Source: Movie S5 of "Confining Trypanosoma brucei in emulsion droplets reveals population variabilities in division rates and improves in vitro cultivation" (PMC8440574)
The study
The authors enclose single bloodstream-form T. b. brucei (strain 427 90-13) in water-in-oil droplets of 0.2, 0.5 or 2 nL, incubate them at 37 °C, and follow the cells in each droplet over time.

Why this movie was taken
It is one of a set filmed at 0, 24 and 48 h for each droplet size; this one should be 0.5 nL droplets after 24 h. Droplets of culture medium in fluorinated oil lie as a monolayer in a sealed glass chamber about 60 µm deep, seen with a x10 objective in transmitted light. There is no fluorescent marker and no drug. Droplets were loaded at an average of 0.175 cells each, so many were empty at the start. The authors score cells as alive by their motion; dead cells appear as faint debris. Single panel; no clock or scale bar; frame interval not stated.

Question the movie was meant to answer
At this time point, which droplets contain trypanosomes, how many, and are they moving?

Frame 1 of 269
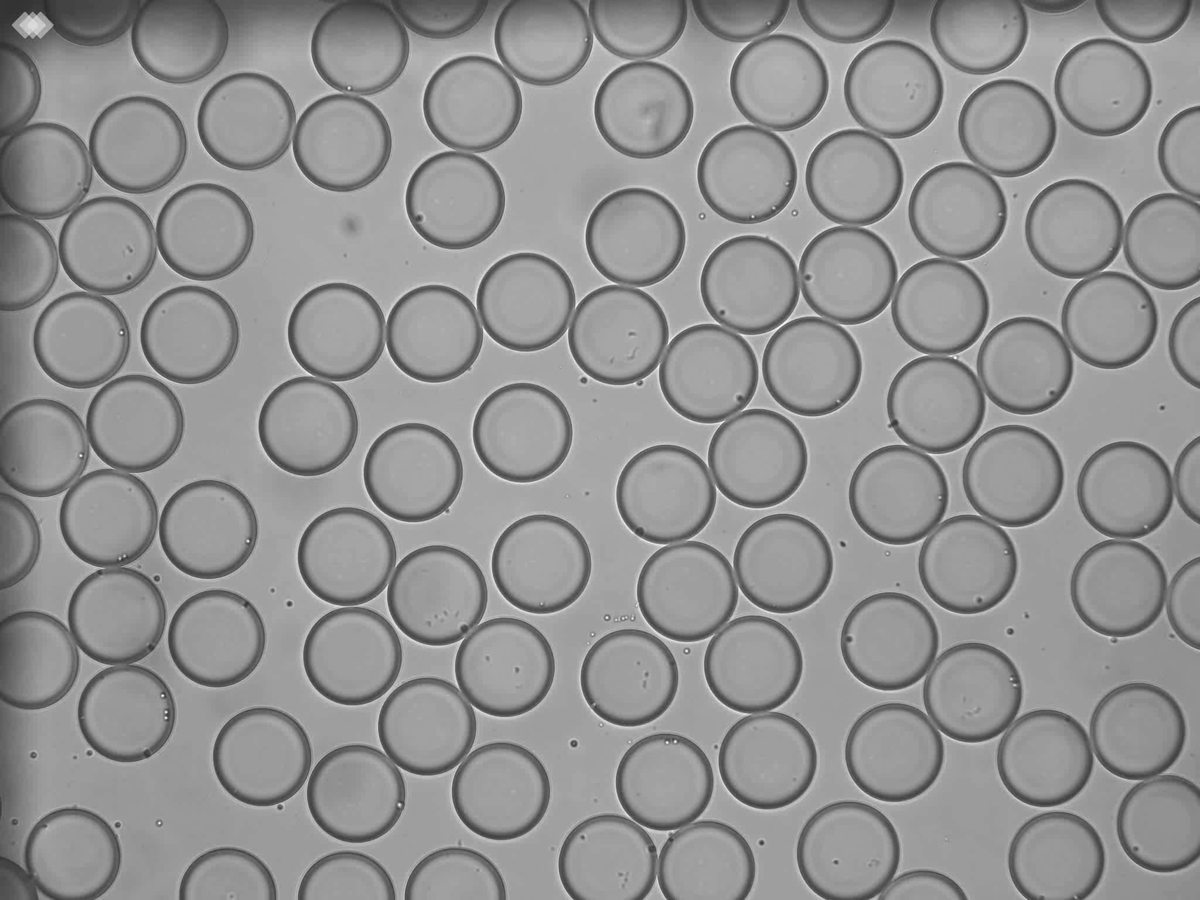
Each aqueous droplet is a closed culture for the founder trypanosome it may have received and that founder's descendants. Bloodstream-form *T. brucei* is a slender cell, roughly 20 µm long, with one flagellum attached along its body; dynein-driven beating of this flagellum propels the cell and keeps it wriggling. The parasite lives on glycolysis, taking up glucose and excreting mainly pyruvate, and known populations in good medium double about every 6 to 8 h. The surrounding fluorinated oil confines the cells but lets oxygen through, which their alternative oxidase needs. The experiment asks whether isolated founders survive and multiply, and how lineages diverge.

Most of the roughly 100 droplets in view hold no recognisable parasite, as random loading at 0.175 cells per droplet predicts: about 84% should start empty. About ten contain small slender or curved bodies, often several together. The study filmed these same droplets twice more: in one movie most occupied droplets hold a single motile cell, in another up to about eight. This movie, with fewer and fainter bodies, therefore probably comes last, at 48 h rather than the presumed 24 h, and the groups are what remains of lineages that had multiplied. A still frame cannot show which are alive; flagellar motion must decide that. The round specks at droplet rims and in the oil lack this shape and are more likely debris.

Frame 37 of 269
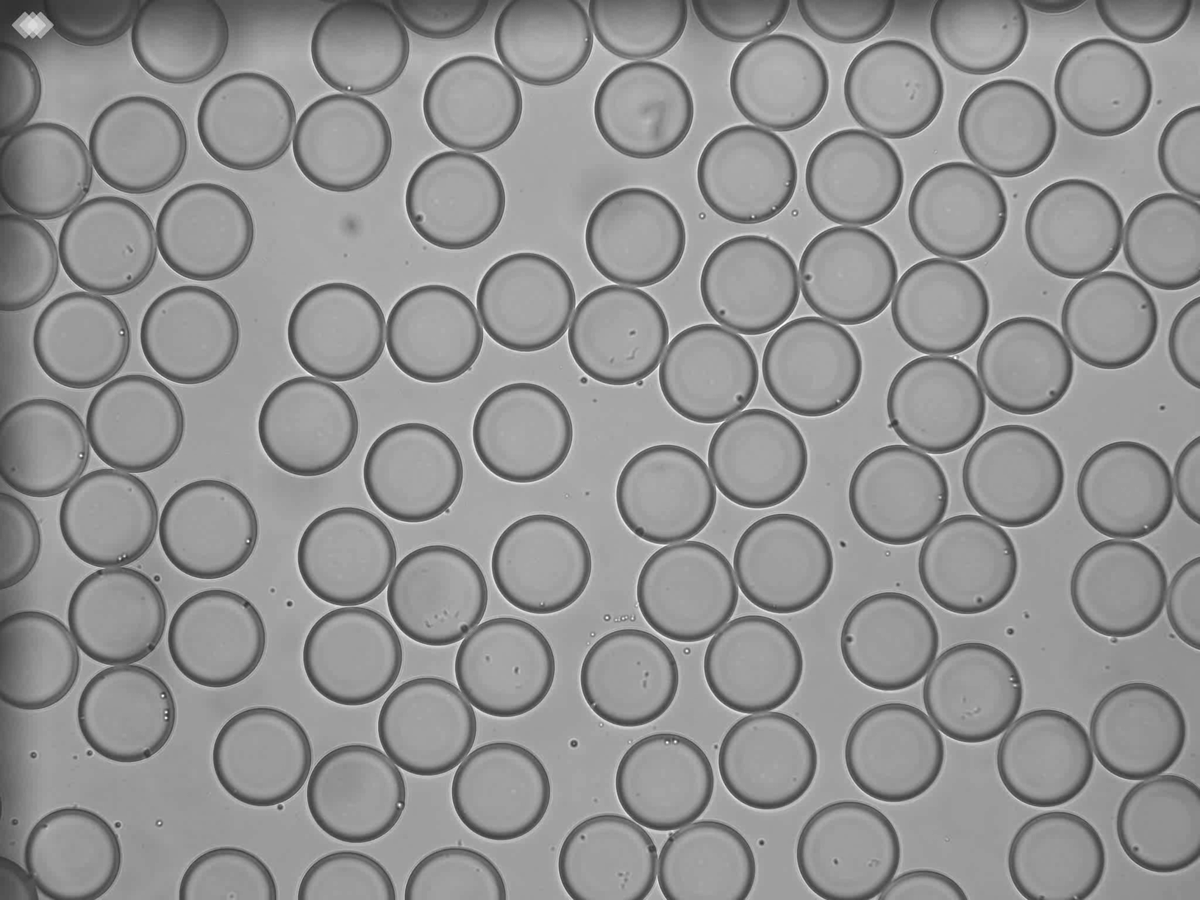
A few trypanosomes are alive and beating in place, while most bodies around them are inert. Four dark bodies, each in a different droplet, change posture: one above a pale S-shaped body tilts by about 25°, one at the end of a row of small bodies bends into a hook, one in the droplet adjoining that row lengthens, and an isolated one near the field's edge turns from a round, end-on outline to an elongated one. Their neighbours in the same droplets and the specks on the rims keep their form, which argues against drift or flicker and favours flagellar beating.

The active cells stay within about 2 µm of where they started. Beating with little net travel is plausible, because in open medium *T. brucei* frequently reverses its flagellar beat and tumbles (PMC3499580), although cells held at the interface or weakened would look similar. No division is visible, as expected if the recording lasts seconds. By the authors' motion criterion only one cell per active droplet scores as alive.

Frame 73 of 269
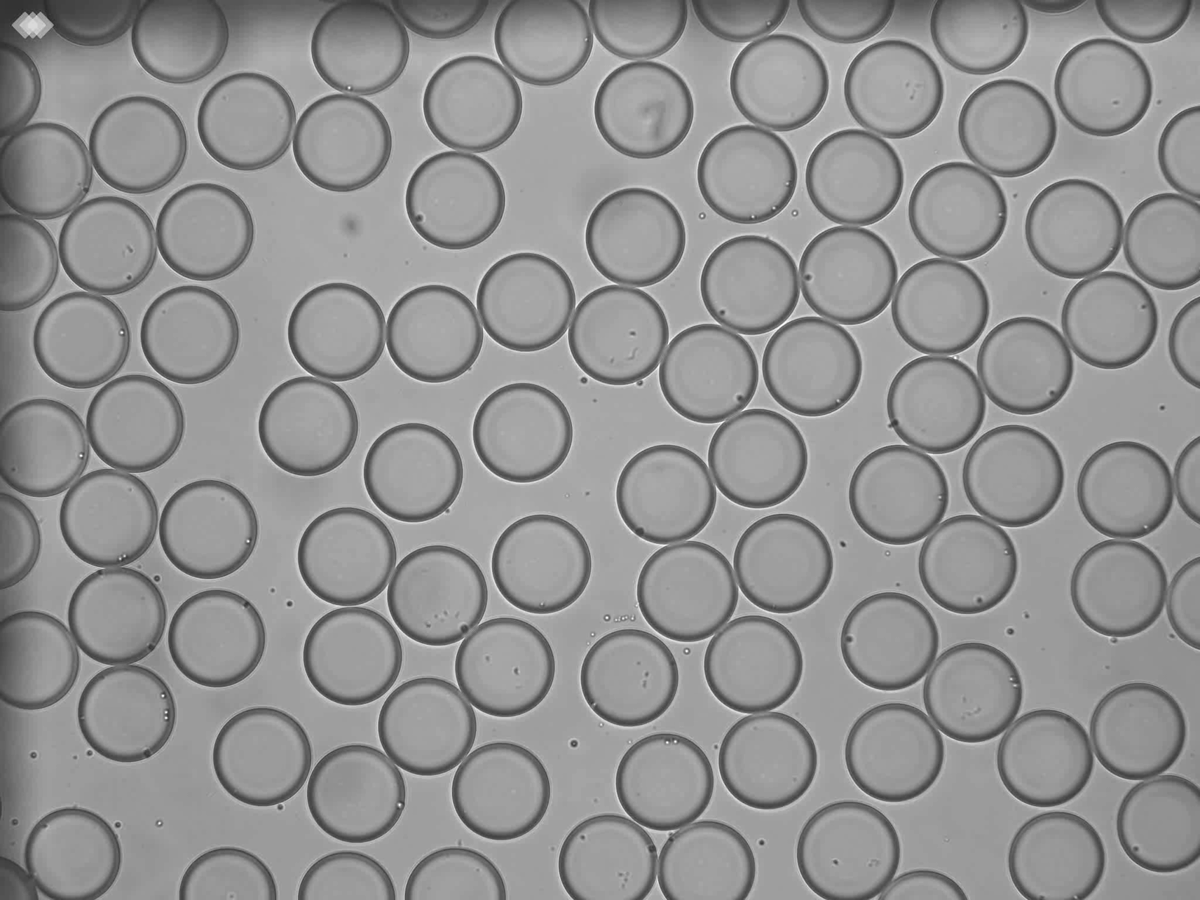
The same four trypanosomes keep changing posture without going anywhere. The dark cell above the S-shaped body swings back through about 35°, the hooked cell in the neighbouring group straightens into an oblique rod, and the isolated cell near the field's edge turns again. The S-shaped body and the other pale bodies do not change, so they are probably dead or immobile.

Healthy cultured bloodstream forms in other work swim at about 5 µm per second, but few keep one direction for long (PMC3499580). Staying put is therefore not proof of weakness: in the study's movie of these droplets at their most crowded, most cells also beat largely in place. Tumbling, resting against the interface and reduced vigour remain possible causes. No division is visible, and no new cells appear in the seemingly empty droplets.

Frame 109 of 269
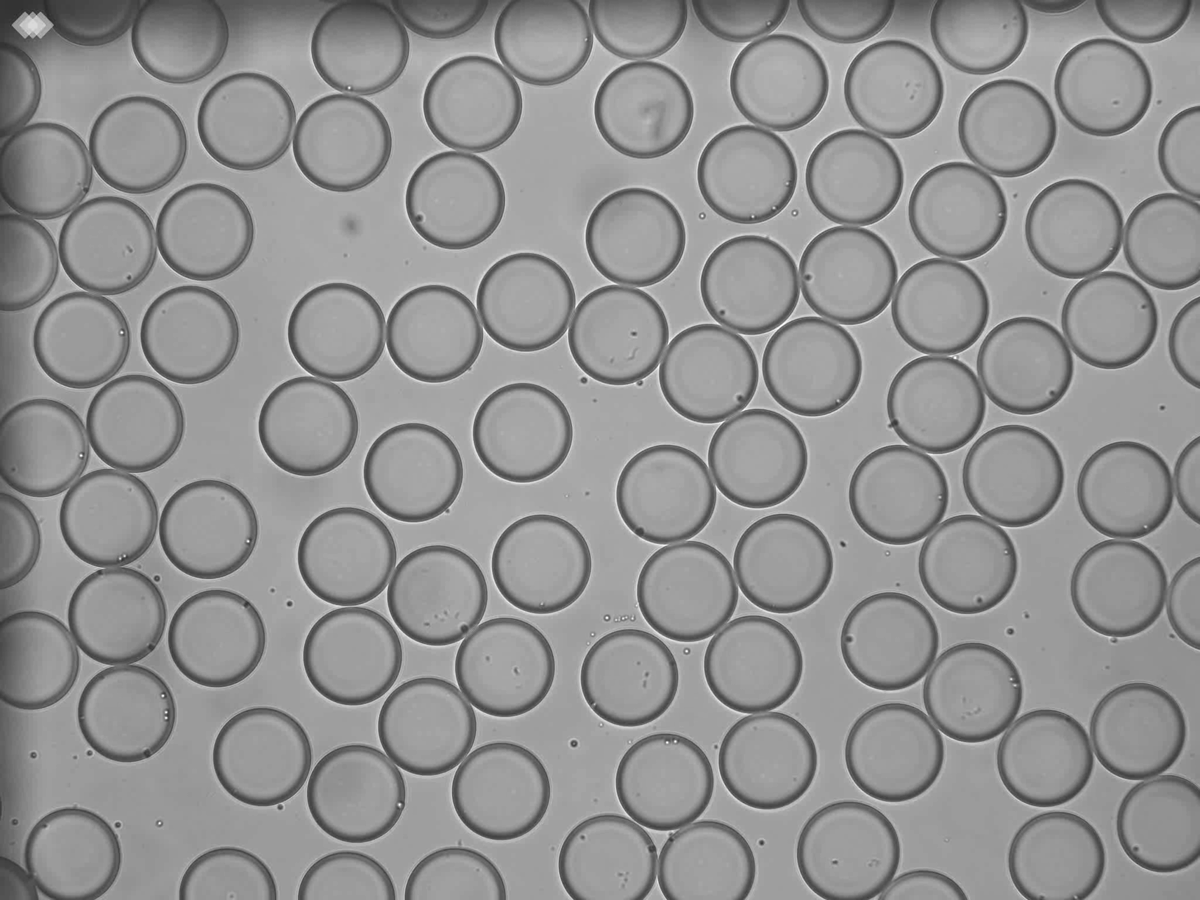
All four active trypanosomes take new postures over this interval. The cell above the S-shaped body shortens and darkens as it turns, probably toward end-on; the cell in the droplet adjoining the row of small bodies makes one of its largest changes, bending and turning oblique; and the other two rotate. The remaining bodies keep place and shape, and I see no division, loss or new cell.

The flagellum of a forward-swimming bloodstream form beats about 18 times per second (PMC3499580), so a free, vigorous cell should look different in nearly every independent image. The movie shows a new image only about every twelfth frame, and these four cells do change from one image to the next, though usually by modest amounts. That fits live cells with feeble or hindered beating. Passive Brownian turning is less likely, because bodies of similar size beside them do not turn and a rigid dead cell would not bend.

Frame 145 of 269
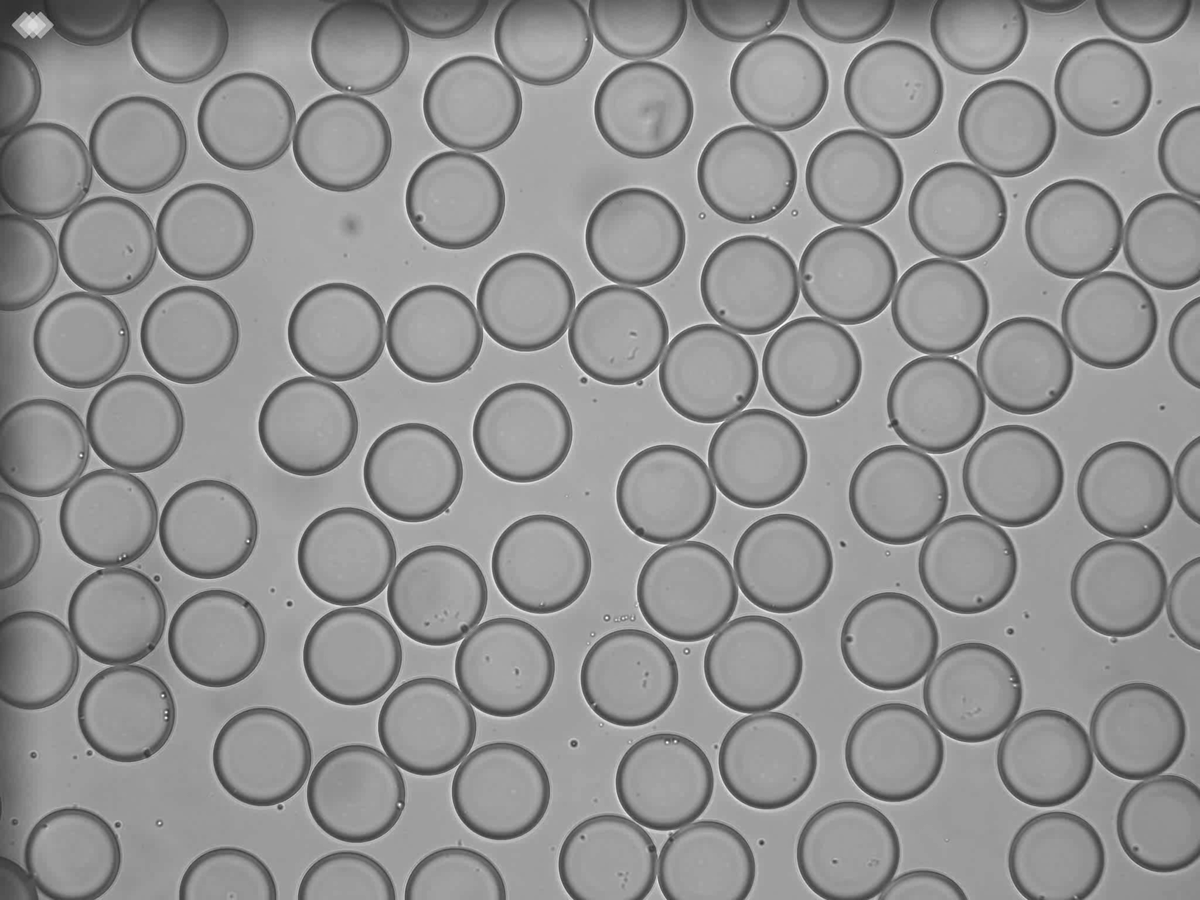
The four active trypanosomes continue to flex and turn, and their neighbours remain inert. The cell above the S-shaped body stretches from a compact form into a thin bar, the cell at the end of the row of small bodies passes through its largest change of outline and becomes compact, and the other two turn. None crosses its droplet, divides or disappears.

The inert bodies beside them tell the lineage's history. If founders had loaded independently at 0.175 per droplet, only about 1% of droplets would have received two or more, roughly one in this field. In the study's earliest-looking movie of these same droplets most occupied ones do hold one cell, and in the crowded movie several, so division after loading produced the groups. A sealed droplet has no phagocytes or flow to clear dead trypanosomes, so most bodies here are probably dead descendants left beside a single survivor or none.

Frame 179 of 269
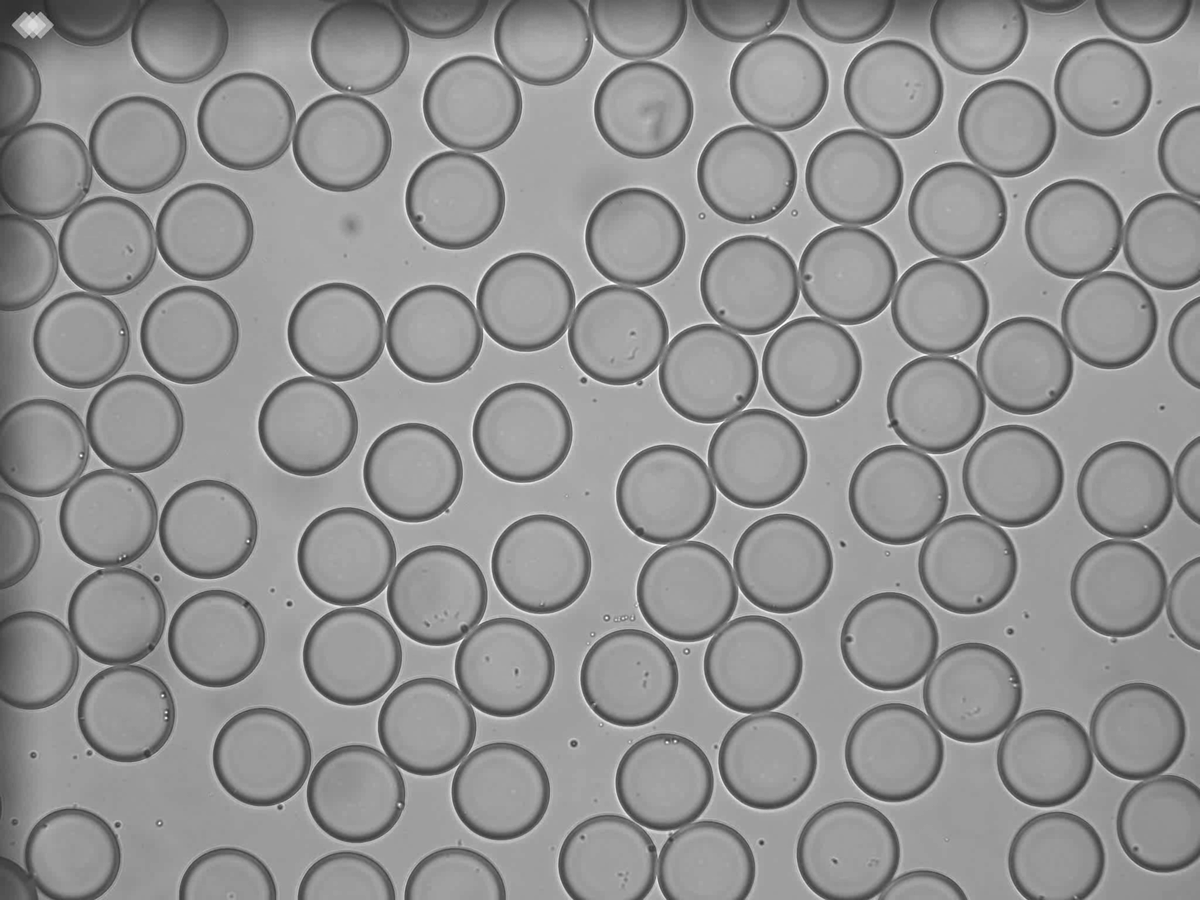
The four active trypanosomes again change posture: the bar-like cell above the S-shaped body shortens into a small arch, the compact cell in the neighbouring group lengthens obliquely, and the isolated cell near the field's edge turns and lengthens abruptly. The small bodies near the edge of the monolayer and the other pale bodies keep place and form, so by motion they score as dead or too feeble to resolve.

Holding the same place suggests that the inert bodies rest on the droplet floor or adhere to the oil interface; in still medium a dead cell would sink and then barely move. The view may also favour settled bodies, because a x10 objective probably focuses on only part of a chamber about 60 µm deep, and a swimmer above or below that plane would be faint. A droplet that looks empty is therefore not proven empty, and active trypanosomes may be undercounted.

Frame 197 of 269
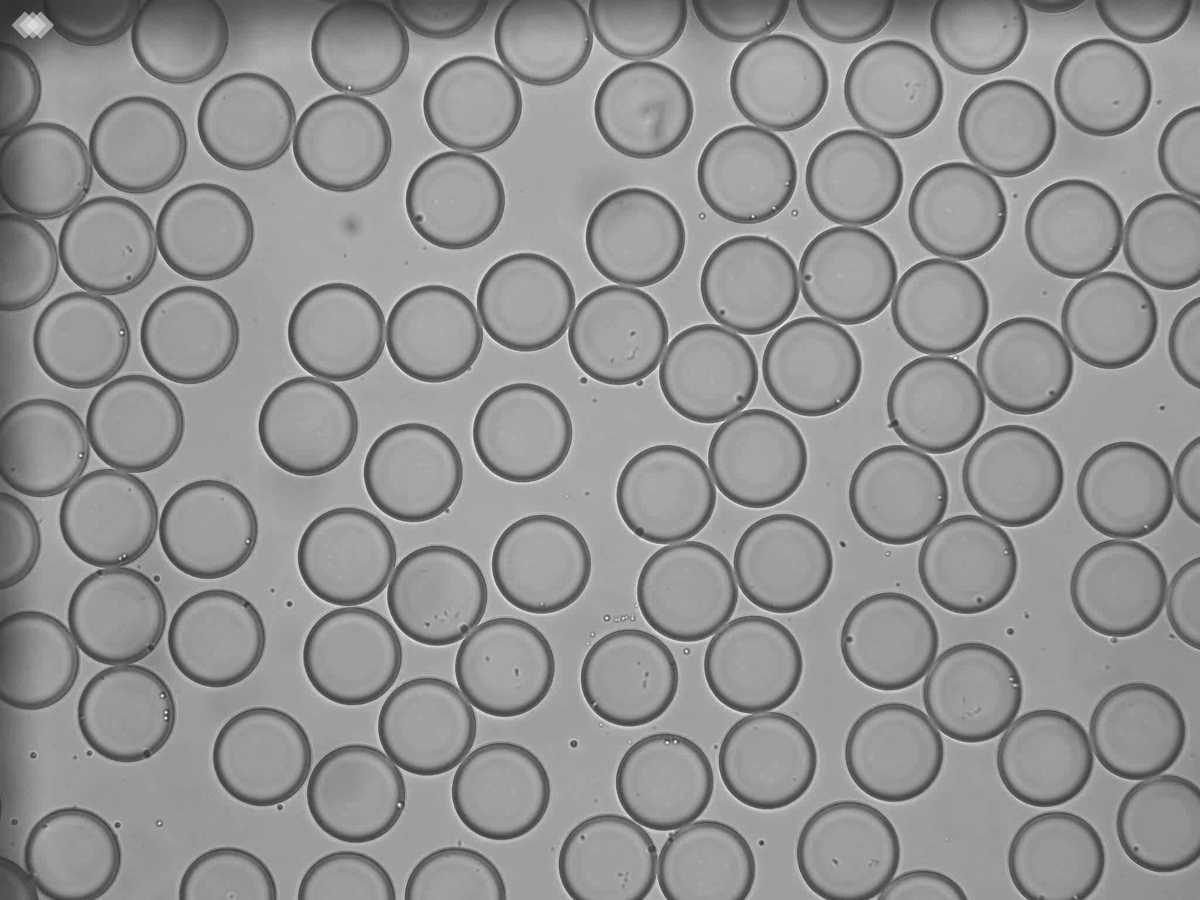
The active trypanosomes keep moving in place. The arched cell above the S-shaped body turns into a tilted rod, and the oblique cell in the neighbouring group draws into a compact dark form; the other two active cells change less. The inert bodies keep their shapes, and no cell divides or swims away.

The losses in these droplets may reflect crowding. If they are 0.5 nL droplets, one cell is already equivalent to 2 million per mL, and the six or so motile cells seen in several of these same droplets in the crowded movie to about 12 million. In other work bulk bloodstream-form cultures at 3 million per mL already count as high density (PMC3659828), and growth usually stops soon after as nutrients fall and excreted products acidify the medium. Lineages may therefore have outgrown their droplets and then died back, though exhaustion of the medium is a guess, since nothing here reports its composition.

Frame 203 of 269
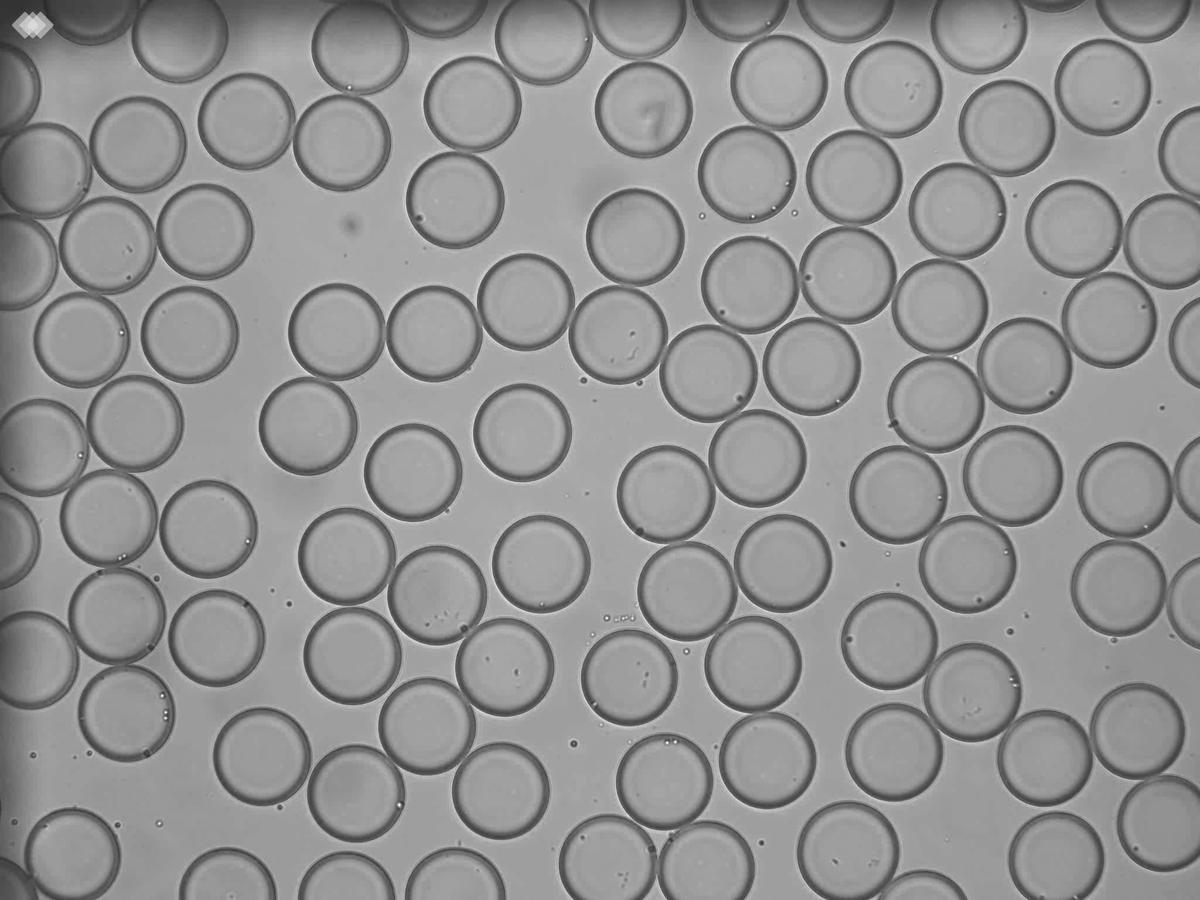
The trypanosomes do not change, because frames 197 and 203 repeat the same image; this step carries no information about beating.

The held image does show what the active and inert cells look like. If the droplets are 0.5 nL, flattened to roughly 115 µm across, the four active cells appear only about 8 to 10 µm long. They are probably curled, tilted or too thin at the flagellar end to resolve, and the many motile cells in the study's crowded movie of these droplets look similarly short. Short outline is therefore not evidence of a fragment. The immobile S-shaped body, by contrast, is about 20 µm along its curve, the length of a whole slender trypanosome, so at least one inert body looks like a complete cell lying flat. Some of the smaller pale bodies may still be remnants.

